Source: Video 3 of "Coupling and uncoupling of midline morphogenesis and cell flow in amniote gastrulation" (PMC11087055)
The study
The authors film early chick embryos in culture to ask how large-scale cell flow in the epiblast relates to formation of the primitive streak, the earliest midline structure. They perturb the embryo and track the cells.

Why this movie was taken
COS cells expressing either control GFP or Vg1, an axis-inducing signal, were implanted at the anterior marginal zone at pre-streak stage IX-X, opposite the posterior marginal zone. Top row: control-GFP/COS embryo; bottom row: Vg1/COS embryo. Left: bright field plus lissamine-tagged oligo (red), electroporated to tag epiblast cells, with tracking overlaid; right: tracking only. Magenta dots are tagged cells; cyan lines are their trajectories over 2 hours. White circles mark the COS implant site; other white outlines are author-drawn and not explained in the caption. Arrows give the axes: anterior upper right, posterior lower left, left upper left, right lower right. Wide-field epifluorescence, 2x objective, imaged every 3 min; printed clocks run from 0 to 17:54 (top) and 18:06 (bottom) h:min. Scale bars 300 µm.

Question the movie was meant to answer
How do epiblast cells move, and what happens along the midline, with each type of implant?

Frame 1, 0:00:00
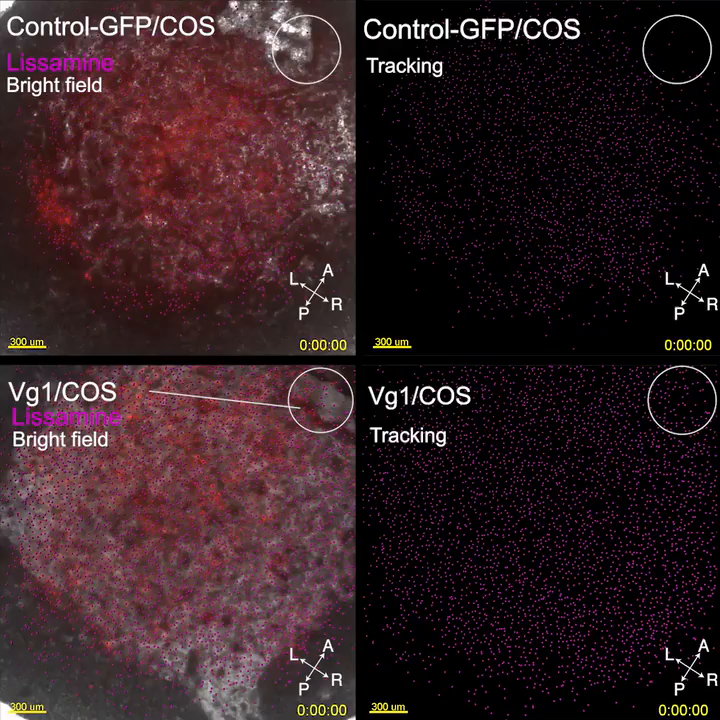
Both embryos are at the pre-streak stage. The epiblast is an epithelial sheet that spans the translucent area pellucida and is ringed by the marginal zone and the yolky area opaca. From other work, Vg1, a TGFβ-family signal from the posterior marginal zone, acts with Wnt to switch on Nodal in the neighbouring epiblast. The primitive streak then forms there, while the sheet flows as two mirror-image vortices, the "polonaise" movements, which carry cells toward the posterior midline and then forward along it. Cell intercalation and ingression are thought to help drive this flow.

The COS cells sit at the opposite, anterior margin. Control-GFP cells should leave the embryo's own posterior organiser in sole charge, whereas Vg1 cells offer a rival axis-inducing source, testing whether the epiblast there will also reorganise its flow and build a midline.

For now neither epiblast shows a streak or any convergence on a midline. Tagged cells are scattered through both sheets, somewhat unevenly, which at this point probably reflects electroporation and detection more than biology. No trajectories have been drawn because tracking is only starting, so their absence does not mean the cells are still. Nor is there any visible response beside the Vg1 implant yet.

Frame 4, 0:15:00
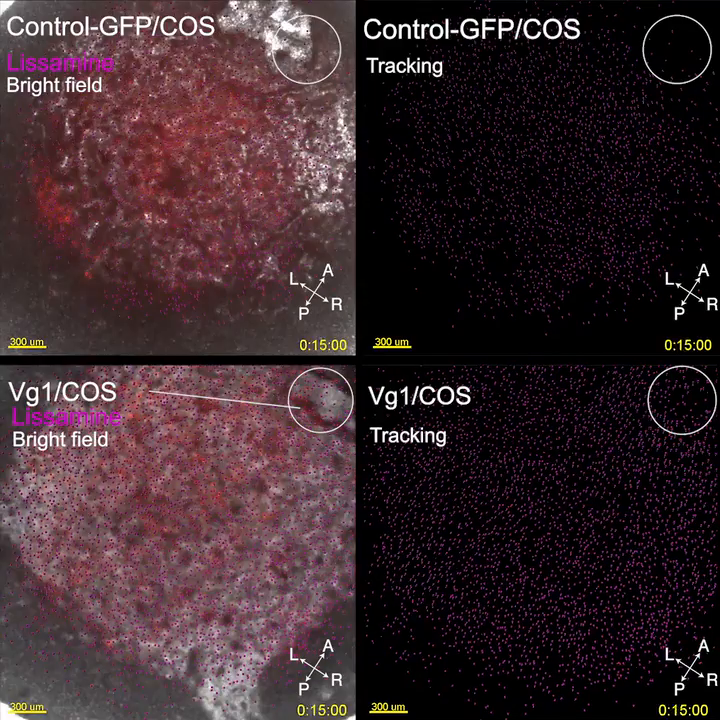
Epiblast cells in both embryos have shifted by a small distance, but neither sheet has organised a flow of its own. Tagged cells moved about 8 µm, roughly a cell diameter, and nearly all in the same direction, the control sheet being especially uniform. A coupled epithelium can move in parallel, because its cells are joined by junctions and carry one another along. Here, however, two separate embryos shift by almost the same amount and in the same direction, so most of this movement is probably shared drift as the cultures settle on the stage, and it is not evidence for polonaise movement. Slightly greater spread among the Vg1 embryo's cells could be the first relative movement within that sheet.

No paired vortices, midline convergence or streak is visible, and cells beside the Vg1 implant do not yet move distinctly from the rest. That is unsurprising: the implanted cells must secrete Vg1, and the epiblast must then respond through transcription, probably including Nodal, before its mechanics change. In related grafts this takes hours. The weaker lissamine signal against brighter bright field is probably an imaging change rather than loss of tagged cells.

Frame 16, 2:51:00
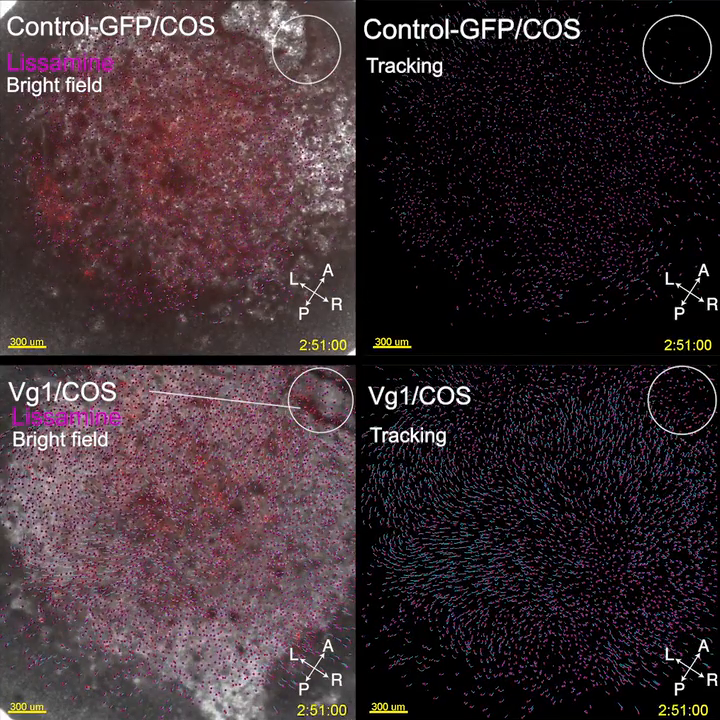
The Vg1 embryo's epiblast is now gathering inward, while the control sheet is almost still. Successive cell positions in the Vg1 embryo show left-flank cells moving toward the centre at about 0.4 µm/min and anterior cells moving centrally more slowly, around a slow central region. Whole-embryo drift alone cannot produce such opposed headings, so cells must be moving relative to one another, with neighbours keeping similar directions as expected in a junction-coupled epithelium. In the control, the early parallel drift of about 0.2 µm/min has stopped, and its trails shortened as that motion left the two-hour tracking window; cells there now move at only about 0.03 µm/min.

The roughly radial tracks therefore mean gathering rather than outward spreading of this part of the sheet. Its area is shrinking by only a few per cent per hour, perhaps through apical contraction or cell crowding, neither of which is resolved. The pattern is not a pair of vortices, nor is it centred on the implant, where tracks remain short. Neither embryo shows a streak, so attributing this difference to Vg1 is premature; embryo-to-embryo variation could explain it.

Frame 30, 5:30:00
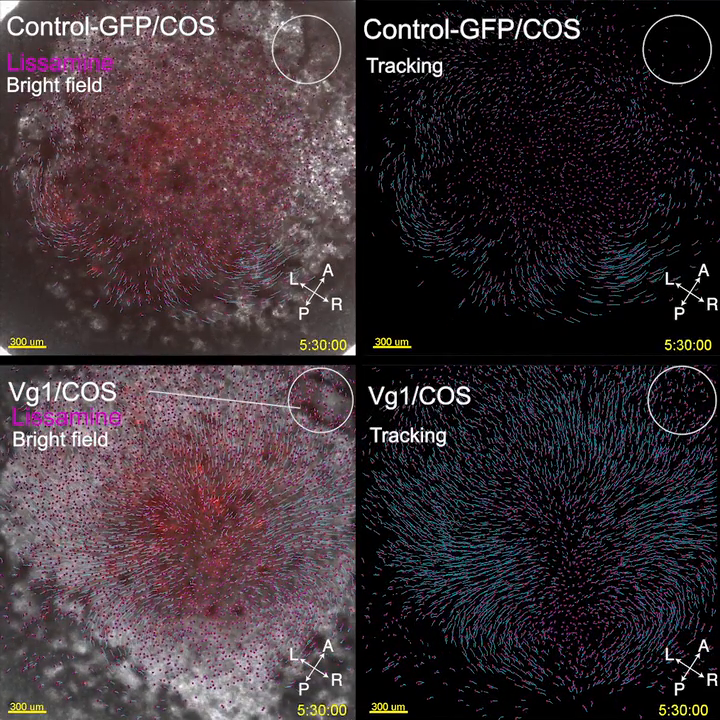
The control epiblast has now begun a two-sided, large-scale flow, the onset of polonaise movement. Cells moved coherently first on the right posterior flank, then on the left. Both flanks now sweep posteriorly and turn in toward the posterior midline, where cells have started moving anteriorly at about 0.4 µm/min, while the centre stays nearly still. This fits lateral epiblast being drawn toward the embryo's own posterior organiser, probably by intercalation there. The fastest cells, on the right posterior flank, reach about 0.9 µm/min.

In the Vg1 embryo, inward gathering has strengthened and become bilateral, shrinking the central sheet by about 7% per hour as lissamine-tagged tissue condenses in the middle. Left and right cells approach the centre at up to about 0.8-1 µm/min, and anterior cells move inward from the implant side. Posterior flank cells curve anteriorly before turning inward, opposite to the control flanks. The embryo's own posterior organiser is therefore not yet directing flow here in the usual way.

Neither embryo shows a distinct streak, and the implant itself barely moves. The opposed flank headings mean the embryos now differ in pattern as well as timing, but with gathering centred on the middle of the sheet, a Vg1 effect remains unproven.

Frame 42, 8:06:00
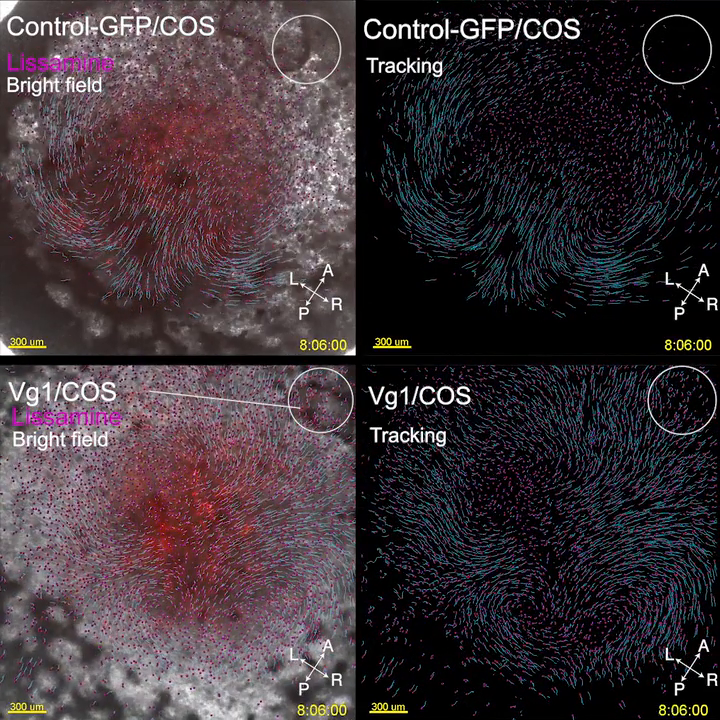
The control epiblast has now organised its two-sided flow into a recognisable polonaise: a pair of counter-rotating vortices, the left one larger. Flank movement strengthened first. Motion then spread from the posterior margin into the formerly still centre, so that the vortices share a midline stream in which cells move anteriorly at about 1 µm/min, while the anterior centre stays slow. A junction-coupled sheet could circulate this way if posterior cells intercalate, drawing in lateral tissue and pushing midline cells forward.

The Vg1 epiblast is also developing paired swirls, but they turn in the opposite sense. Its right flank moves anteriorly at about 0.8 µm/min, the left swirl's outer arm also heads anteriorly, and tissue between them moves inward from the implant side and begins to run posteriorly. A polonaise organised from the anterior end would look like this, whereas the embryo's own posterior organiser should produce the control's sense of rotation. The reversal is therefore the first sign that an anterior source may be directing flow. It is incomplete: general gathering continues more weakly, the far posterior tissue still creeps anteriorly, and the implant remains slow. Neither embryo shows a distinct streak, so here the large-scale flow precedes a visible one.

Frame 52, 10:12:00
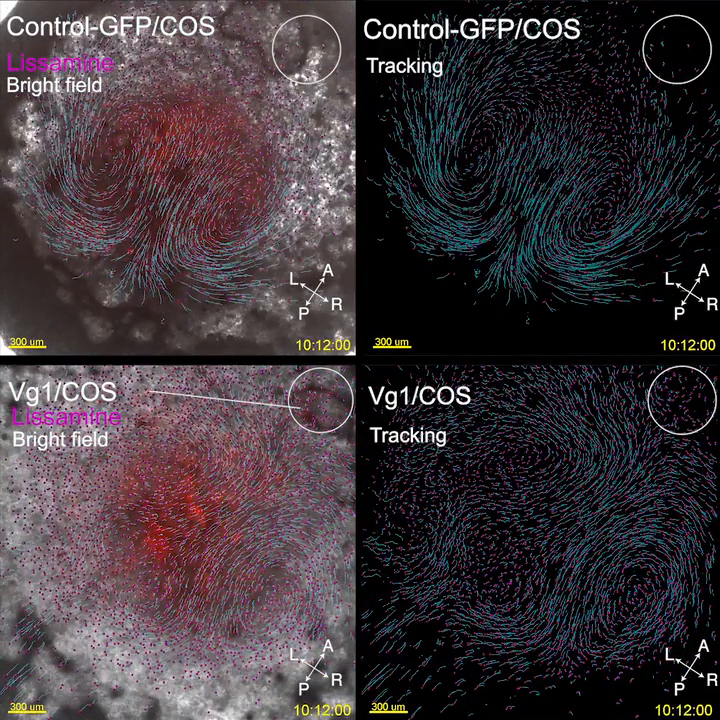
The control epiblast has strengthened its polonaise: both vortices are now well-defined whorls, and cells in the midline stream between them advance at about 1.4 µm/min, carrying motion into the formerly slow anterior centre. A junction-coupled sheet could spread motion this way while posterior cells keep intercalating, though intercalation itself is not resolved here.

The Vg1 epiblast has reorganised more. A stream now runs inward from the implant side, through the centre, to the posterior margin, where cells that were nearly still have started moving posteriorly at about 0.3 µm/min. The right swirl has grown into a large vortex, its outer arm moving anteriorly and its inner arm following the stream. Left-anterior cells have begun to turn in the opposite sense: they move toward the implant's midline along the anterior side and away again along the inner side. Together these form a mirror-image pair around the implant's stream, a polonaise of reversed polarity, while the earlier left-posterior swirl has lost its closed rotation. This probably reflects tissue intake induced by Vg1. In other embryos, anterior Vg1 grafts switched on a streak gene and a planar-polarity gene nearby by 9 h but not 6 h (PMC9691481), so the timing is plausible. Implanted cells themselves remain slow, and neither embryo shows a distinct streak.

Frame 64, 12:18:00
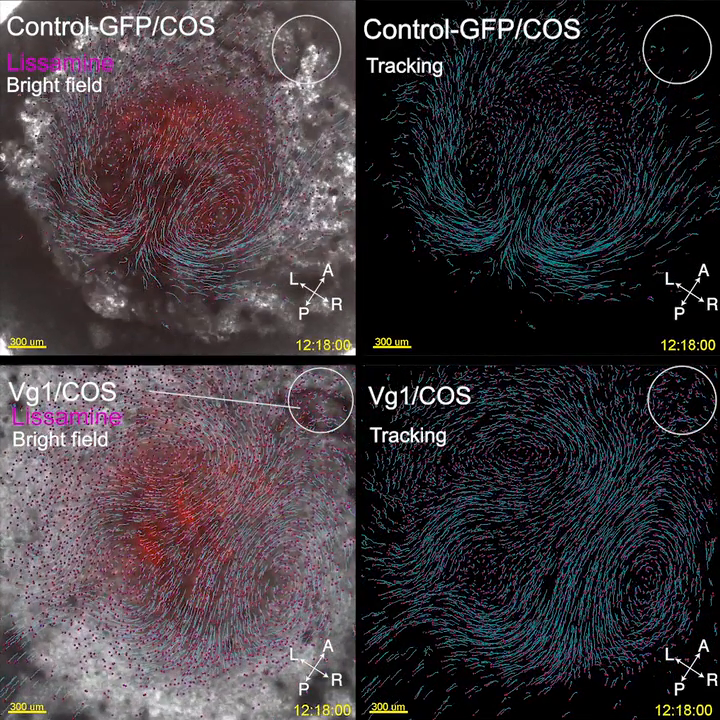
The Vg1 epiblast now circulates around the implant's own midline, after its left-anterior cells closed their path into an elongated whorl that partners the large right vortex. The two turn in opposite senses on either side of a stream leading away from the implant at about 1.3 µm/min. The stream fans out at the posterior margin and moves outward there at about 1.2 µm/min, so this fan is an outflow, not intake by the native organiser. The vortex pair strongly suggests a second site of intake induced by Vg1.

Native posterior activity appears elsewhere. At the left-posterior edge the former swirl has opened into two branches that pass on either side of a slow core. Cells now converge from both sides onto a short dark line there, first discernible around 11:30. This is probably the native streak beginning, displaced to the left by the induced flow, although ingression is not resolved.

The control keeps a single vortex pair. Its right whorl now looks better rounded than the left, which has narrowed, reversing their earlier size difference. Posterior tracks pinch more tightly where the flanks meet, consistent with continued convergence and intercalation there, while anterior motion weakens to about half its recent speed. The control shows no distinct streak.

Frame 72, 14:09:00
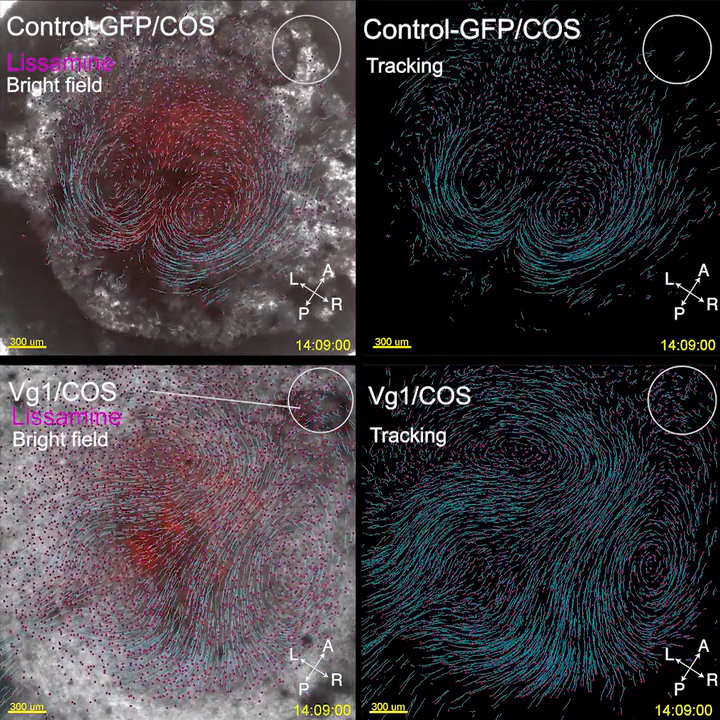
The control epiblast has restored a more balanced polonaise and is starting to build a visible midline. The narrow left whorl widened and rounded, and the right whorl moved about 200 µm toward the midline, so two closed vortices now nearly touch. Where they meet posteriorly, lissamine-tagged tissue has begun to concentrate into a short band about 130 µm wide, roughly twice as bright as its surroundings, as tagged left-flank tissue sweeps in. The tracks trailing posteriorly from this point faded and the anterior epiblast remains slow. Probably the posterior tissue that fed the midline has largely been drawn in. Continued intercalation or ingression could sustain the band, but neither is resolved.

The Vg1 epiblast keeps its implant-centred vortex pair, so this reversed circulation is stable rather than transient. The stream away from the implant and the posterior outflow remain strong, each above 1 µm/min, and the right vortex has narrowed. One branch of the stream now sweeps across to the left flank and the other along the posterior margin. Both bend toward the left-posterior edge, where cells close on the dark line from either side at about 0.5 µm/min. The line has lengthened and darkened, as expected of a native streak, but tissue along it moves toward the margin rather than forward, as if the stronger induced flow overrides the usual anterior stream.

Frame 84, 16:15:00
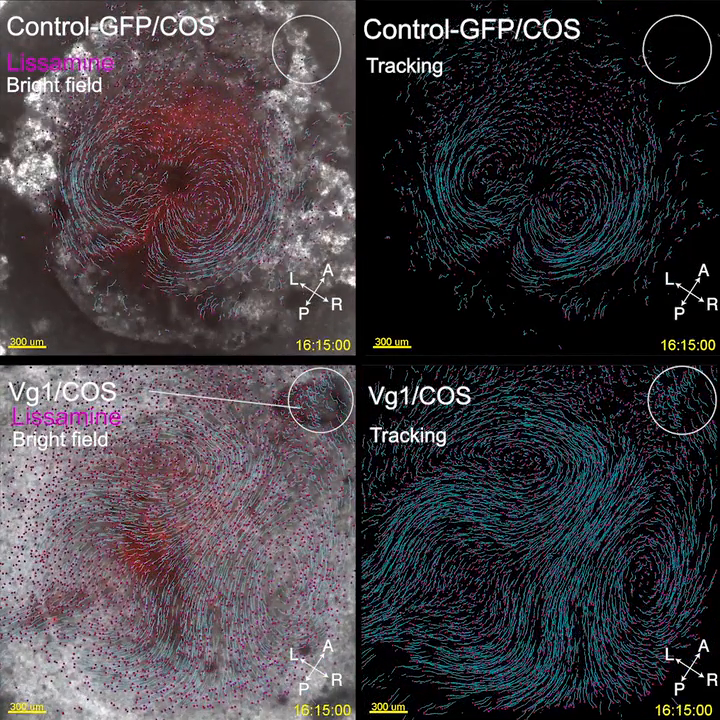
The control epiblast keeps its two counter-rotating vortices, but the flow is giving way to convergence on a midline. The lissamine-tagged band where the flanks meet has become narrow and distinct. Cells now approach it from both sides at about 0.5 µm/min, while forward movement along it has slowed from about 1.1 to 0.3 µm/min. The left whorl's core becomes less orderly as its tracks turn straight toward the band. In other work, polonaise paths give way to direct lateral-to-medial ones once a streak forms and ingression concentrates there (PMC4029171). The band is therefore probably an early streak, although neither intercalation nor ingression is resolved. Tracked cells remain sparse just ahead of it, which could reflect detection as easily as cell loss.

The Vg1 epiblast strengthened its implant-centred circulation, with the stream reaching about 1.7 µm/min around 15:30 and the left-anterior whorl rounding out. Longer tracks at the implant point outward, at about 0.6 µm/min, so the implanted cells are carried away with the margin and are not themselves drawn in. The right vortex elongates, and the central lissamine-rich patch stretches posteriorly, as expected where the stream shears a connected sheet. A tagged line now coincides with the dark left-posterior line, and cells still converge on it, so a displaced native streak is probably forming. No comparable structure is visible yet beside the implant.

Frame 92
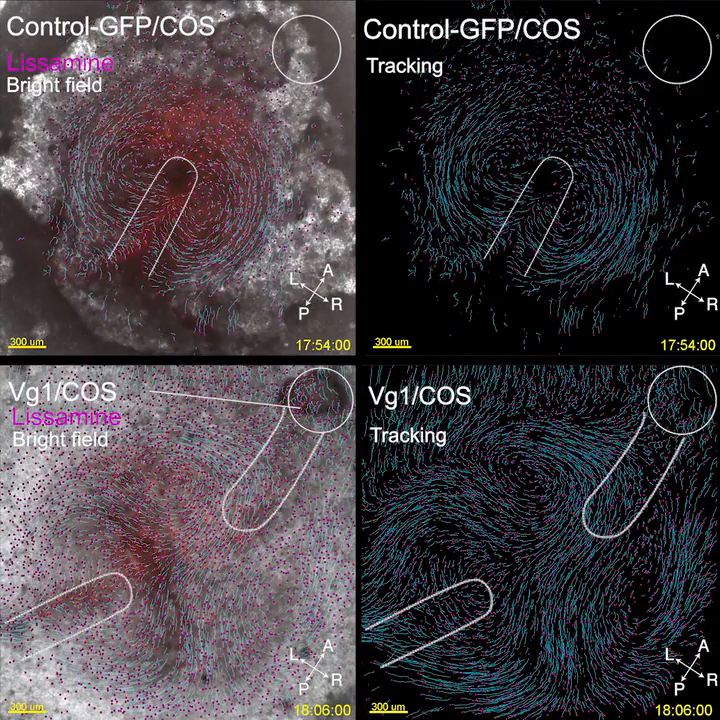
The control epiblast is finishing with one midline, whereas the Vg1 epiblast is organised around two. In the control, circulation keeps easing, and cells still close on the lissamine-tagged band from both sides at about 0.3-0.4 µm/min with almost no movement along it. The authors' outline encloses this band and ends at the sparsely tracked spot, so it probably marks the streak, built as lateral cells converge and intercalate.

In the Vg1 embryo, one outline follows the start of the stream leading inward from the implant, and another encloses the tagged, dark band at the left-posterior edge. Tissue converges on both, the implant-side one mainly from its left-anterior flank at up to about 1 µm/min, and the left-posterior one from both sides at about 0.4 µm/min. They probably mark an induced and a native streak, though the induced one has no unmistakable streak structure here. A companion study says that the native streak extends despite flow disturbed by ectopic Vg1 and a second streak (PMC11831138). The left-anterior whorl flattens, and the right vortex opens into long flank tracks. The margins, including the implant, now move outward on opposite sides of the embryo, so the parallel anterior tracks reflect spreading of the sheet rather than simple drift. Vg1 therefore probably induced both the reversed flow and a second midline.

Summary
The epiblast is a connected epithelial sheet, so a local change can move tissue far away. From other work, Vg1 helps induce Nodal and a streak, and cell intercalation and ingression there are thought to draw in lateral cells and drive circulation (PMC4029171).

At 0:00 neither embryo had a streak, and the first small shifts were mostly shared drift. By 2:51 the Vg1 epiblast was gathering inward while the control was almost still. Control flanks were sweeping posteriorly by 5:30 and formed a polonaise by 8:06, two counter-rotating vortices with cells moving forward along the midline. This flow peaked around 10:12 to 11:00, at about 1.5 µm/min, then eased. A tagged midline band began at about 14:09, was distinct by 16:15 and was outlined at 17:54.

The Vg1 epiblast formed swirls of opposite sense by 8:06. By 10:12 a left-anterior whorl and a large right vortex flanked a stream running from the implant side to the posterior margin, and this persisted. From about 12:18 cells also converged on a dark line at the left-posterior edge. By 18:06 author outlines marked this line and the start of the implant's stream.

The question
Largely answered. With control cells, flanks move posteriorly and midline cells anteriorly, as one vortex pair around a posterior midline, with little organised motion at the implant (10:12, 14:09). A band, probably the streak, then forms between the vortices (17:54). With Vg1 cells, the dominant vortex pair has reversed polarity: the right flank moves anteriorly, and a stream leads away from the implant (10:12 to 18:06). A probable native streak still forms, displaced to the left-posterior edge. This supports Vg1 inducing both flow and an axis. There is one embryo per condition here, although a Vg1 embryo filmed under mitotic arrest in the same study shows the same reversed pair. The induced streak is not unmistakable without its outline. Intercalation and ingression are unresolved, so what drives the flow remains open.

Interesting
1. Control flow precedes any visible midline band by about nine hours (about 5:00 versus 14:09). Intercalation may drive flow before the streak thickens, or this imaging may miss an early streak. The order seen is fairly certain; the cause is not. Membrane imaging with a Brachyury reporter, with intercalation blocked, would test it.

2. The presumed native midline in the Vg1 embryo lies left of the posterior pole, and cells close on it from both sides while tissue along it moves toward the margin, not forward. Convergence onto a streak may therefore be separable from the forward polonaise stream. The induced flow may displace the native axis, or it may have started off-centre. The directions are fairly certain; the cause is not. Replicate embryos with the implant at varied angles, stained for streak markers, would help.

3. The control outline ends at a dark, sparsely tracked spot that was present by 0:15. It stayed within about 80 µm while epiblast cells starting there were carried about 200 µm, so it is probably not a patch of untagged epiblast. A fixed feature beneath the sheet, or in the illumination, could hide cells there, although later cell loss at the streak tip could add to it. Confidence is moderate that it predates the band and does not travel with the epiblast. Uniform membrane labelling with optical sectioning could distinguish these.

